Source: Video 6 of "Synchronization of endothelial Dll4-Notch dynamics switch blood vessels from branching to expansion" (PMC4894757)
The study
The authors follow expression of the Notch ligand Dll4 in mouse endothelial cells, in culture, in embryoid bodies that grow vessel sprouts, and in mouse tissue, at different levels of the growth factor Vegfa and of Dll4, and compare this with computer simulations.

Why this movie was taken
It is part of the live imaging of the Dll4 reporter in embryoid bodies made from mouse embryonic stem cells and grown in a collagen I gel with Vegf. The line, 3Dll4-dVenus, carries one additional copy of Dll4 linked to dVenus, a destabilised yellow fluorescent protein (half-life about 15 min) that reports Dll4 expression. Only this signal is shown, as an intensity heatmap (dark blue low, through purple, red and yellow, to white high). The caption does not give the Vegf dose; it is probably the normal one (50 ng/ml). Single panel, confocal z-stacks, 20x objective, one frame about every 30 min; the printed clock runs from 0 to about 16 h 33 min. Scale bar 20 µm.

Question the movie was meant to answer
How does the Dll4 reporter signal behave over time in individual cells of a sprouting embryoid body?

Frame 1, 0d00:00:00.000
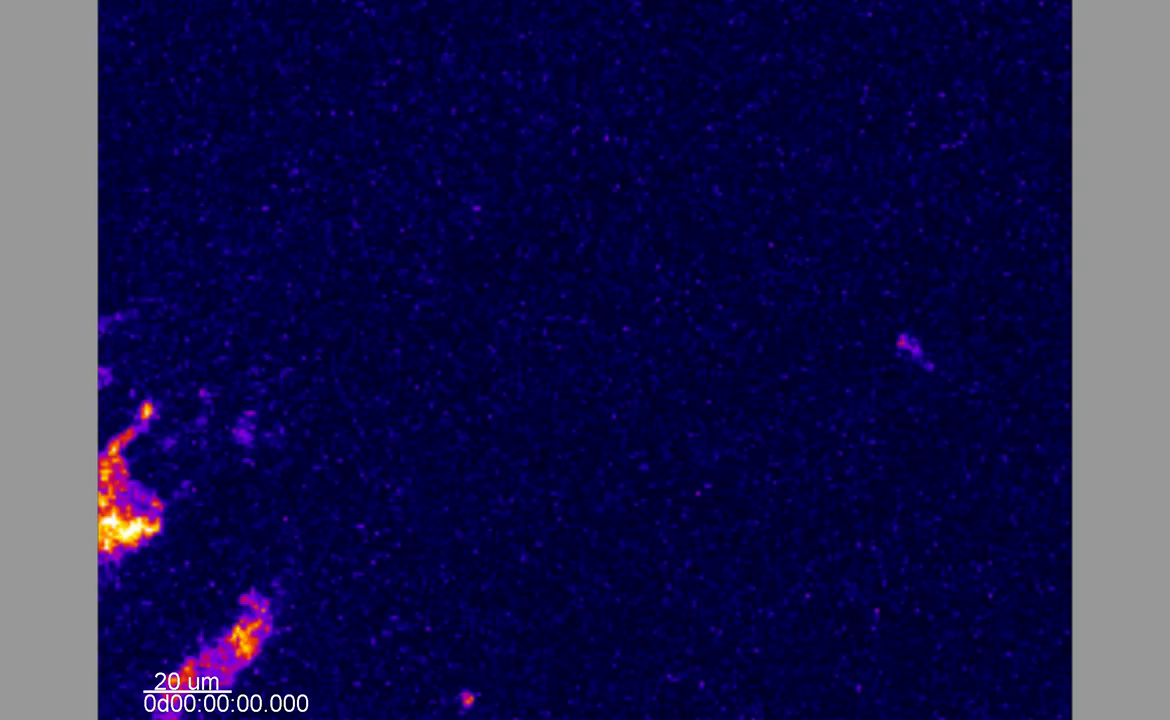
Endothelial cells in this embryoid body compete for position as they push vessel sprouts into the collagen gel. Vegf acting through Vegfr2 raises Dll4. Dll4 on one cell activates Notch in the neighbour it touches, and in the usual model that neighbour then lowers its Vegf receptivity and its own Dll4. This lateral inhibition should separate Dll4-high cells, which tend to lead, from Dll4-low cells that follow. Because dVenus lasts only about 15 minutes, its brightness follows recent Dll4 expression, so the movie can test whether a cell's level holds steady or rises and falls over hours.

At the start, expression is already very uneven. One cell or small group, cut off by the edge of the field, reports the strongest Dll4 and extends a thin process about 15 µm or more into the gel, a shape that fits a sprouting endothelial cell. A second, elongated cell nearby reports intermediate to high levels. Faint patches beside them may be weakly expressing cells or parts of cells, and the few isolated spots farther out could be cells or debris. The dark remainder is probably mostly gel, but Dll4-low cells would be invisible here, so sprout outlines and tip or stalk positions cannot be assigned yet.

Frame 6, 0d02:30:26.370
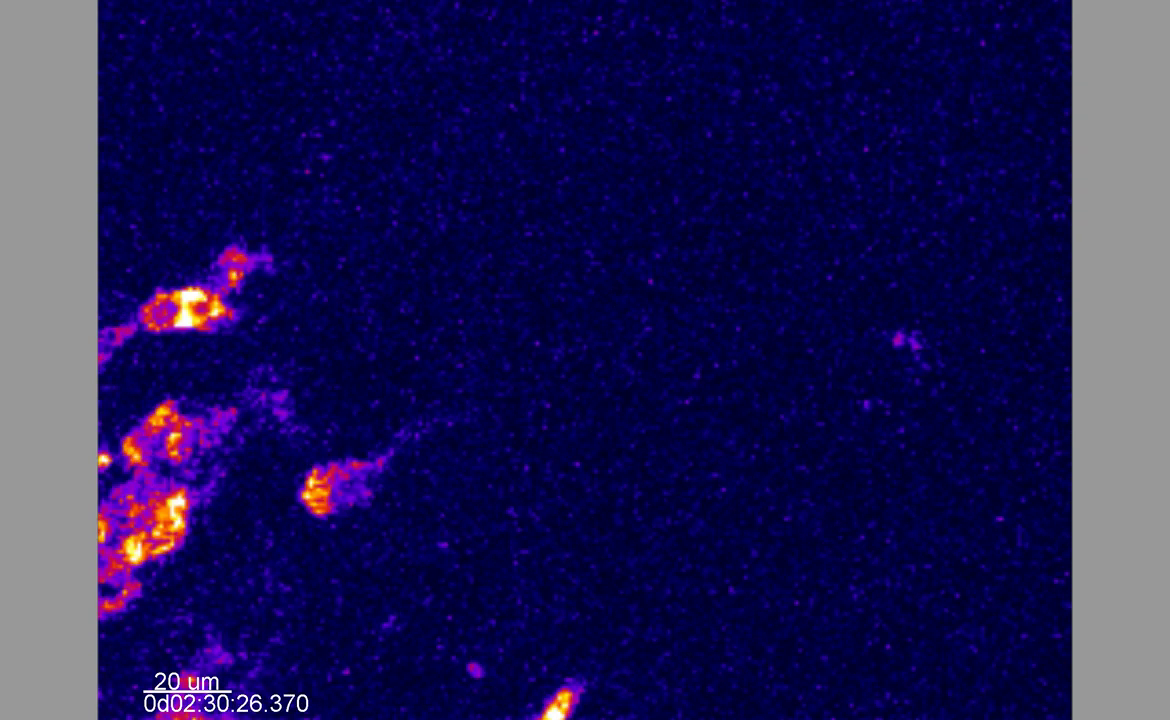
Endothelial cells are migrating out into the gel while Dll4 expression stays high in several of them at once. A strongly expressing cell entered at about 0:30 and advanced its front roughly 30 µm in two hours; a small labelled piece now lies ahead of it behind a narrow neck, and could be its own protrusion or a second cell. The earlier bright mass resolves into at least two adjacent cells, both still expressing strongly. If they touch, lateral inhibition has not separated them yet, which is plausible because the Notch gene-regulatory loop in endothelium is thought to work on the order of hours (PMC7934951).

The elongated cell seen at the start probably moved ahead around 1:00, stretched, then drew in its rear and reached forward with a thin process. Its reporter looked weaker during stretching and stronger at the rear by 2:30, but its summed signal dips by only about 15% and then recovers. Much of the local brightening is therefore dVenus concentrated as the cell compacts, with at most a modest change in Dll4 expression. A cell behind it dims by 2:30, as would occur if Dll4 fell, though a shift in depth could look similar.

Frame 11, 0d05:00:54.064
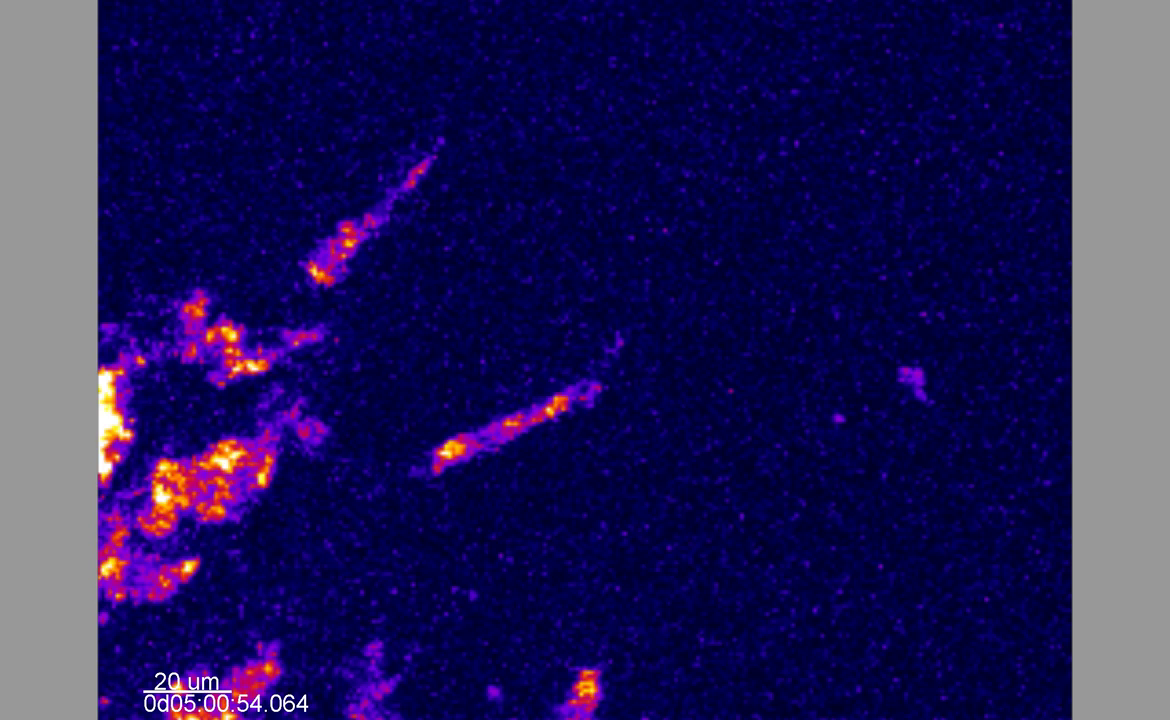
Two Dll4-expressing endothelial cells have moved out ahead of the group, each reaching forward first and freeing its rear later. The foremost cell thickens its thin process into a long front while its rear gains only about 10 µm by 4:00. That rear then advances about 25 µm in an hour, as expected if rear adhesions release and the cell contracts, but the front gains nearly as much, so the cell moves on as a slender spindle still about 45 µm long. The second leader separates from a neighbour between 4:00 and 4:30, after a narrow visible link between them is lost, although a weakly labelled contact could persist.

Dll4 does not simply rank cells by position. Both leaders mostly report intermediate levels, while clustered cells behind stay high and one at the field edge becomes the strongest by 5:00, though it may be moving into view. Stretched regions of the foremost cell look dim, yet its summed signal rises by roughly a fifth between 2:30 and 5:00 as it lengthens from about 25 to 45 µm. Its Dll4 expression is therefore probably increasing while it extends, and local brightness alone would miss this because thin regions hold less reporter. Stable high/low alternation is still not evident.

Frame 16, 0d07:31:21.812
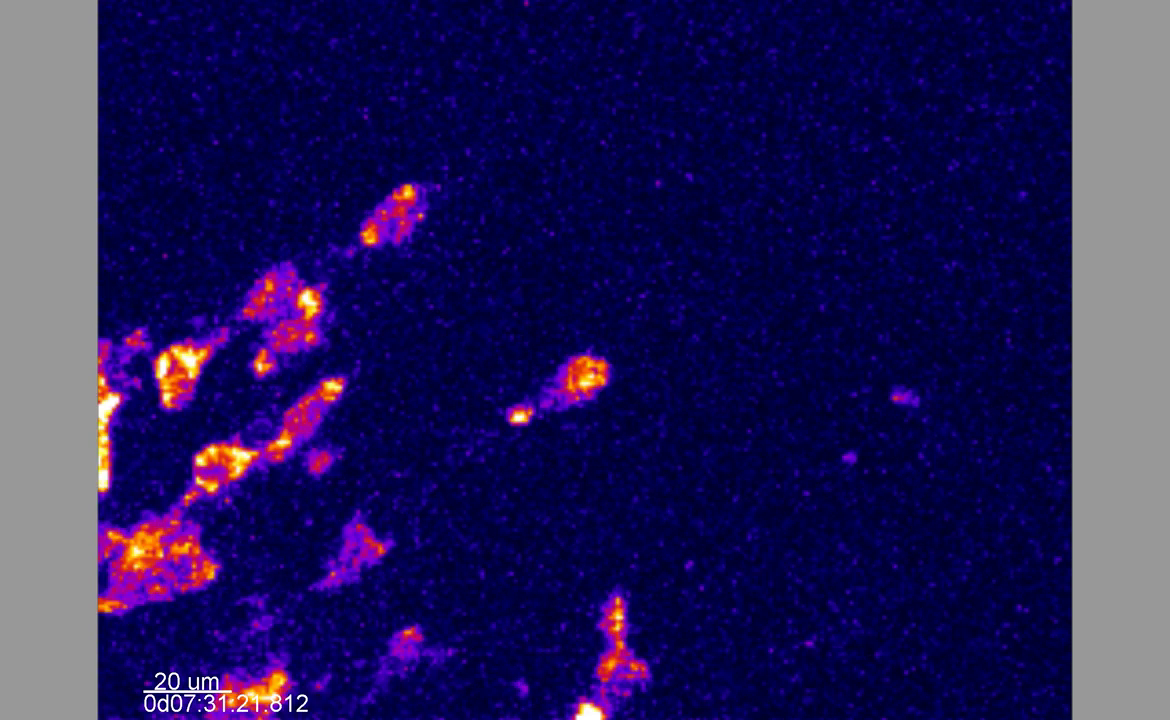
Both lead cells lose their advance, while Dll4-expressing cells behind them stretch out and close the gap. The foremost cell keeps elongating to about 60 µm by 6:00, then frees its rear over the next hour. Between 7:01 and 7:31 it goes into reverse: the whole body slips back about 15 µm, the front retreats about 25 µm, and a short bright piece lies behind where the rear had been. Passive specks in the gel move less than 2 µm meanwhile, so the cell itself retreats, as when front adhesions give way while an attached tail still pulls. Early division or death cannot yet be excluded. The second leader repeatedly extends and withdraws a thin process with little net progress.

The foremost cell's reporter looks over a third brighter once rounded, but its summed signal changes by only about 5% from 6:31 to 7:31. Compaction of existing dVenus explains this better than new Dll4 expression.

Behind the leaders, the strongly expressing cluster rearranges from about 6:00 into elongated cells linked by narrow bridges, probably strand formation. Several remain high together, one beside a weaker neighbour, so contact has not yet imposed clear alternation. Signal at the field edge falls, then is high again by 7:31, but cells crossing the edge could explain this.

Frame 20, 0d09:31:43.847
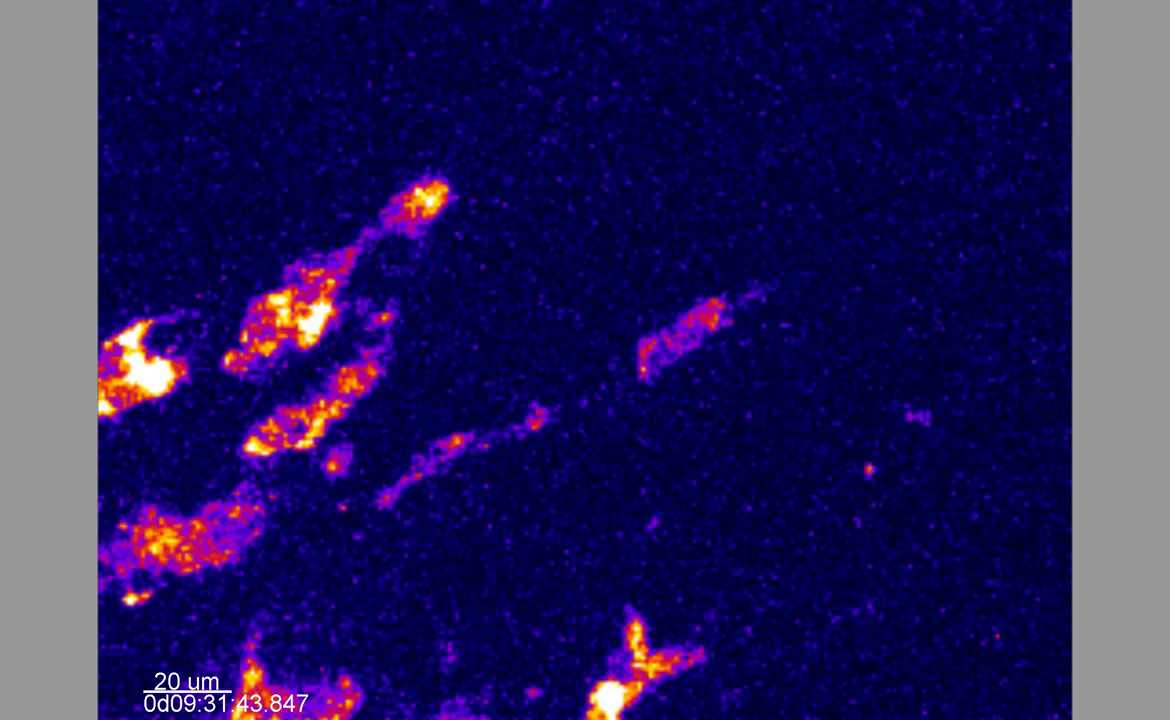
The foremost endothelial cell resumes migration, so its retreat and rounding at 7:31 were a reset between steps, not death, and no division is visible. By 8:01 it has stretched into a spindle and taken up its trailing piece; its body is then about 25 µm farther on by 9:31, with a new thin process in front. Its summed reporter signal falls by about 35% between 7:31 and 9:31 while its outline keeps about the same area. Neither stretching nor spreading explains that loss, so declining Dll4 expression is now likely, although a depth change could contribute.

Over the same two hours the outer cell of the group, the second leader, goes the other way: its summed signal rises by roughly a quarter. Two cells at the front thus change Dll4 in opposite directions at once, which argues against a common rhythm here and against a change in the imaging as a whole.

Behind the foremost cell, a weakly expressing cell draws out to roughly 40 µm toward it, so reaching forward does not require high Dll4 at that moment. In the cluster, one cell joins the neighbour ahead by 8:31 and the outer cell is bridged to them by 9:01, while a lower strand loses its narrow links around 8:01 and regains one by 9:31. An intensely expressing cell enters behind. Touching cells remain high together, so clear alternation is still absent.

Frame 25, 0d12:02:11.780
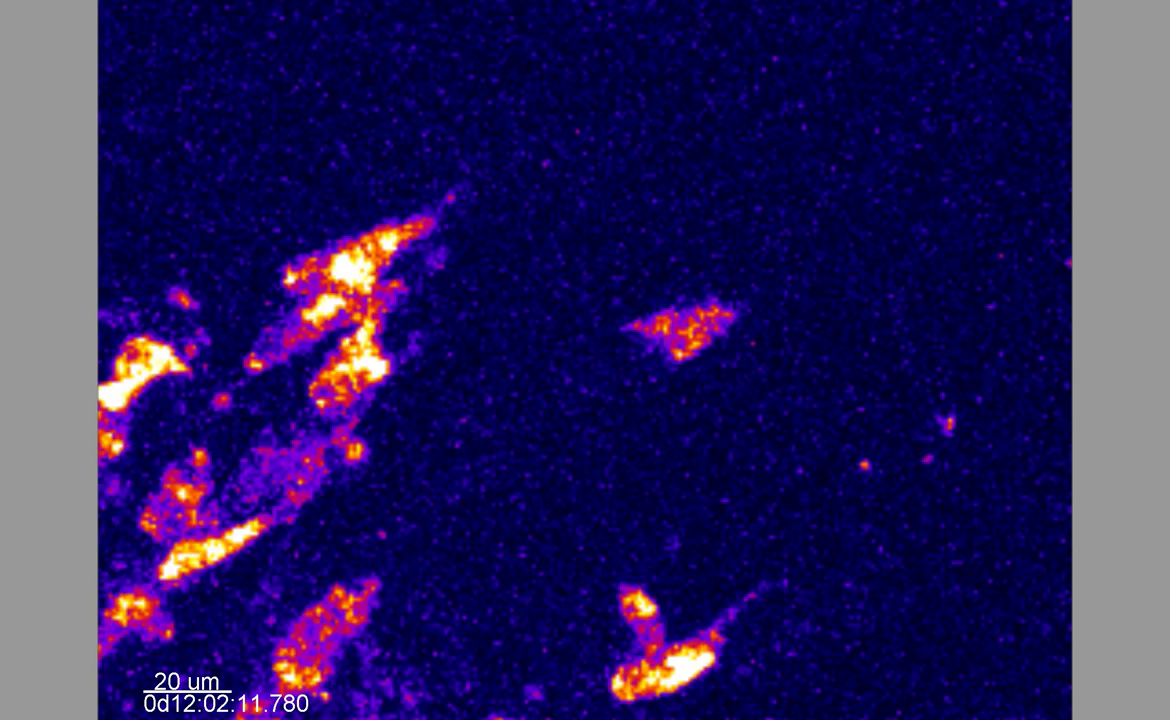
The leading edge reorganises by exchanging contacts rather than advancing. The foremost cell gives up about 15 µm by 11:02 while the weakly expressing follower frees its rear and reaches it. The leader looks brighter as they meet, but its outline shrinks by about a third and its summed signal stays at the low level of 9:31 to 10:01, so compaction explains the brightening. By 12:02 one compact outline remains, with about the signal of the two cells added together. They are therefore probably pressed together or overlapping; this contact gives no sign of a rise in Dll4, and fusion need not be assumed.

Behind them, the outer cell keeps gaining Dll4 reporter to 10:31, through the loss of its visible bridge at 10:01, so an evident link is not needed for the rise. It is then drawn back into the cluster and sends out a new forward process. A second strand's cell joins from about 10:31, and these touching cells stay high together. A separate lead pair has moved fully into the field, one very bright cell joined at its rear to a weaker one.

A narrow, strongly expressing cell slides along a broad, weak one, another clear high-low pair. The broad cell was already fading before it arrived, so this contact did not start that decline; lateral inhibition may maintain the difference.

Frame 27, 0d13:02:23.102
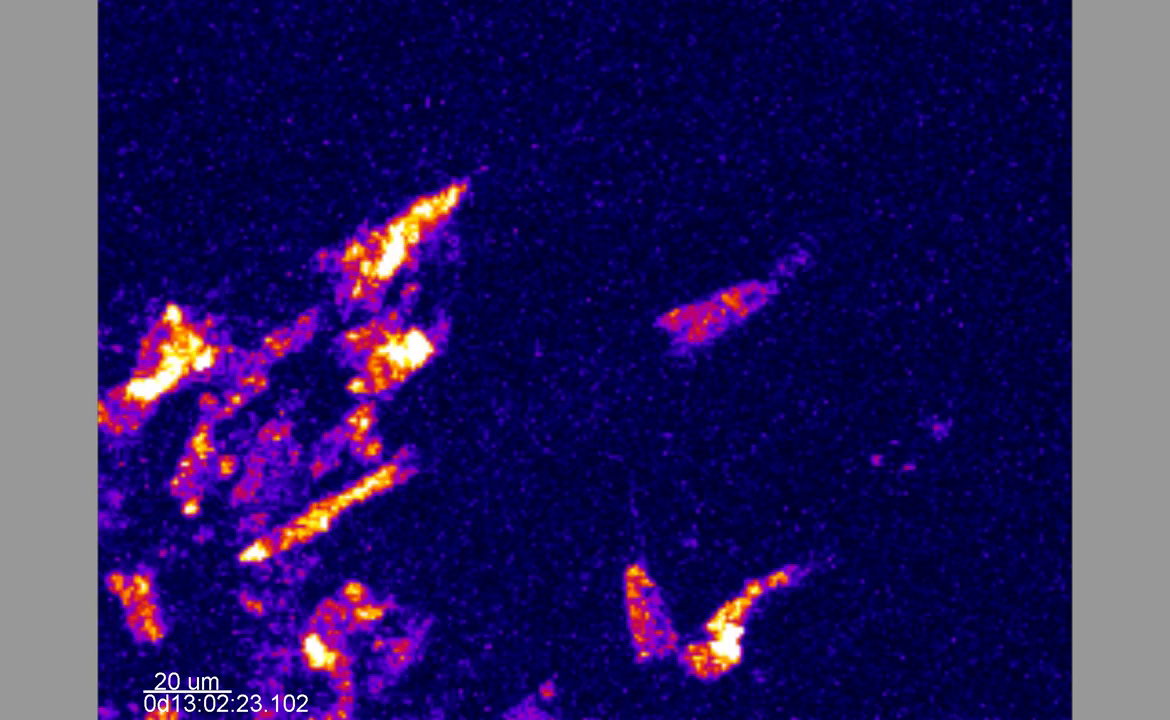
The group is loosening: touching cells pull apart and stretch forward, with Dll4 levels changing little in most of them. In the cluster, the upper cell narrows and reaches ahead, and its bright link to the cell below fades by 13:02. Its weak trailing arm now lies apart, in a patchy strand toward the bright cells at the field edge. The two lower leading cells, joined at their rears until 12:32, are almost separate, each on its own heading. The brighter holds roughly twice the summed signal of its partner, a high-low pair that could reflect Notch inhibition. It keeps its strongest signal in the rear body, so peak reporter signal need not mark the advancing front.

The narrow cell glides past its broad neighbour, its front gaining about 30 µm and its rear about 20 µm, yet stays high. The neighbour stays low throughout, which fits maintained inhibition but does not prove it.

The foremost body, which probably still includes the follower, starts forward again with a new process. It looks a little dimmer than at 12:02, but its summed signal drops by only about 10%, so no clear change in Dll4 expression follows the contact.

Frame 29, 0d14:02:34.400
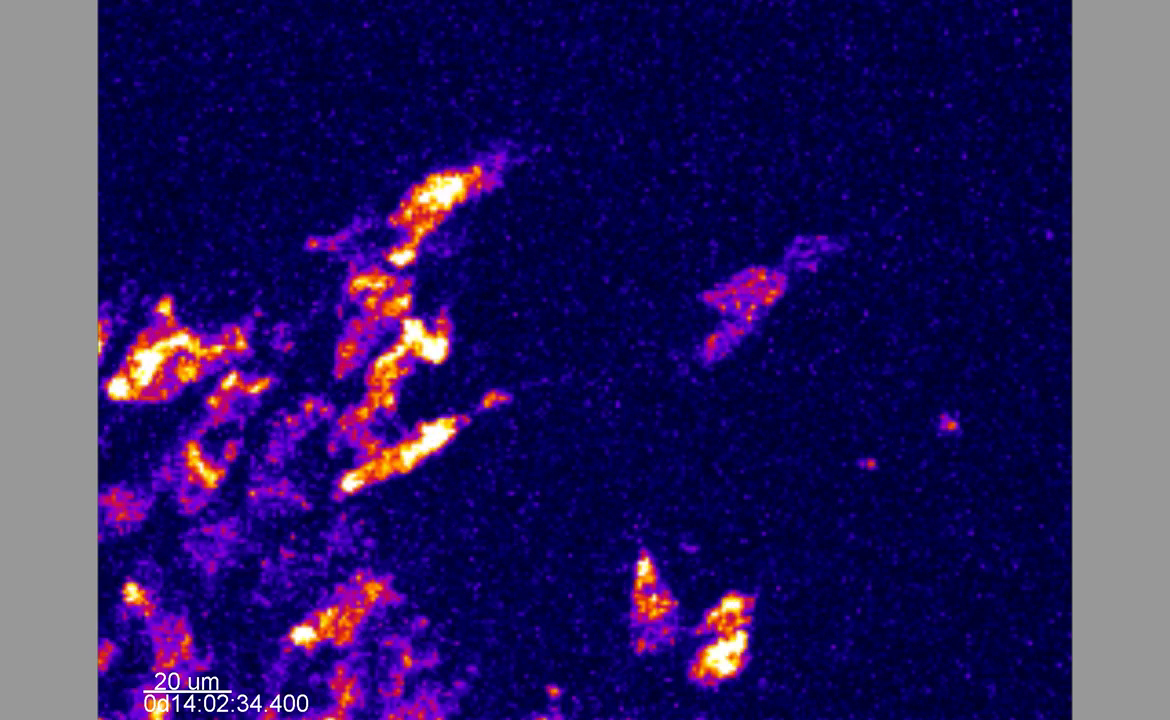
Migrating cells trade contacts again: the bright narrow cell clears its weak neighbour and slots in beside the trailing end of the lower cluster cell. Its rear advances about 25 µm, faster than its front, so the body shortens, while a thin new process reaches ahead. Its reporter brightens, though compaction alone could do that. The broad neighbour stays low as the cell leaves; any release from Notch inhibition would probably take longer to show.

The patches behind the lower cluster cell join into its trailing arm. The upper cell advances about 10 µm, and a bright narrow neck again ties it to labelled material behind, so the loosening I described at 13:02 was partial. These touching cells still express strongly together.

Farther out, the brighter lower leader withdraws its long process only after 13:32, becoming compact and two-lobed; folding or early division are both possible. It has now parted from its weaker partner, yet still holds about twice the reporter. The foremost body creeps forward about 8 µm with modest Dll4. A weaker lobe now lags behind it, most simply the follower emerging from the overlap, although it could be the leader's own tail.

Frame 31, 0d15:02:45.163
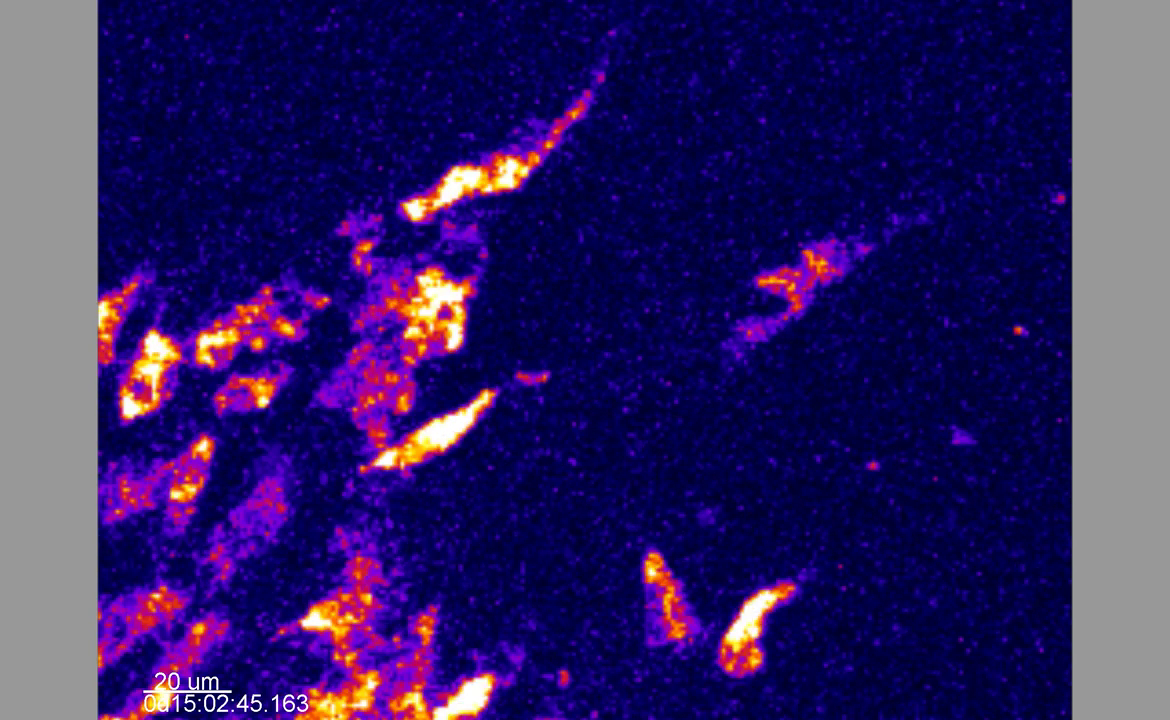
Endothelial cells switch back into outward migration, and several break contacts behind them. The upper cluster cell loses its bright neck by 14:32, then reaches about 35 µm further ahead while its rear gains only about 10 µm. Its body stays strongly labelled throughout, so recent Dll4 expression probably continues through both stretching and loss of contact.

The lower leader unfolds into one curved cell with a new front process, which favours folding over the early division I considered. Two hours after parting began, it still holds about twice the reporter of its weaker partner, so the difference does not need an evident contact to persist. The foremost body gains roughly 15 µm and brightens slightly, but expression remains modest. The weak lobe behind it draws out and stays attached by a narrow link, so the pair still moves together.

The lower cluster cell's front broadens and stays bright as the labelled region behind it dims, with the narrow, uniformly bright cell alongside. This high-low contrast could reflect Notch inhibition, although spreading or overlap could also contribute. Near the field edge, the bright mass separates into elongated cells, several still high, while faint patches beside them gather into a weak spindle. Dll4 differences persist, but no regular alternation has formed.

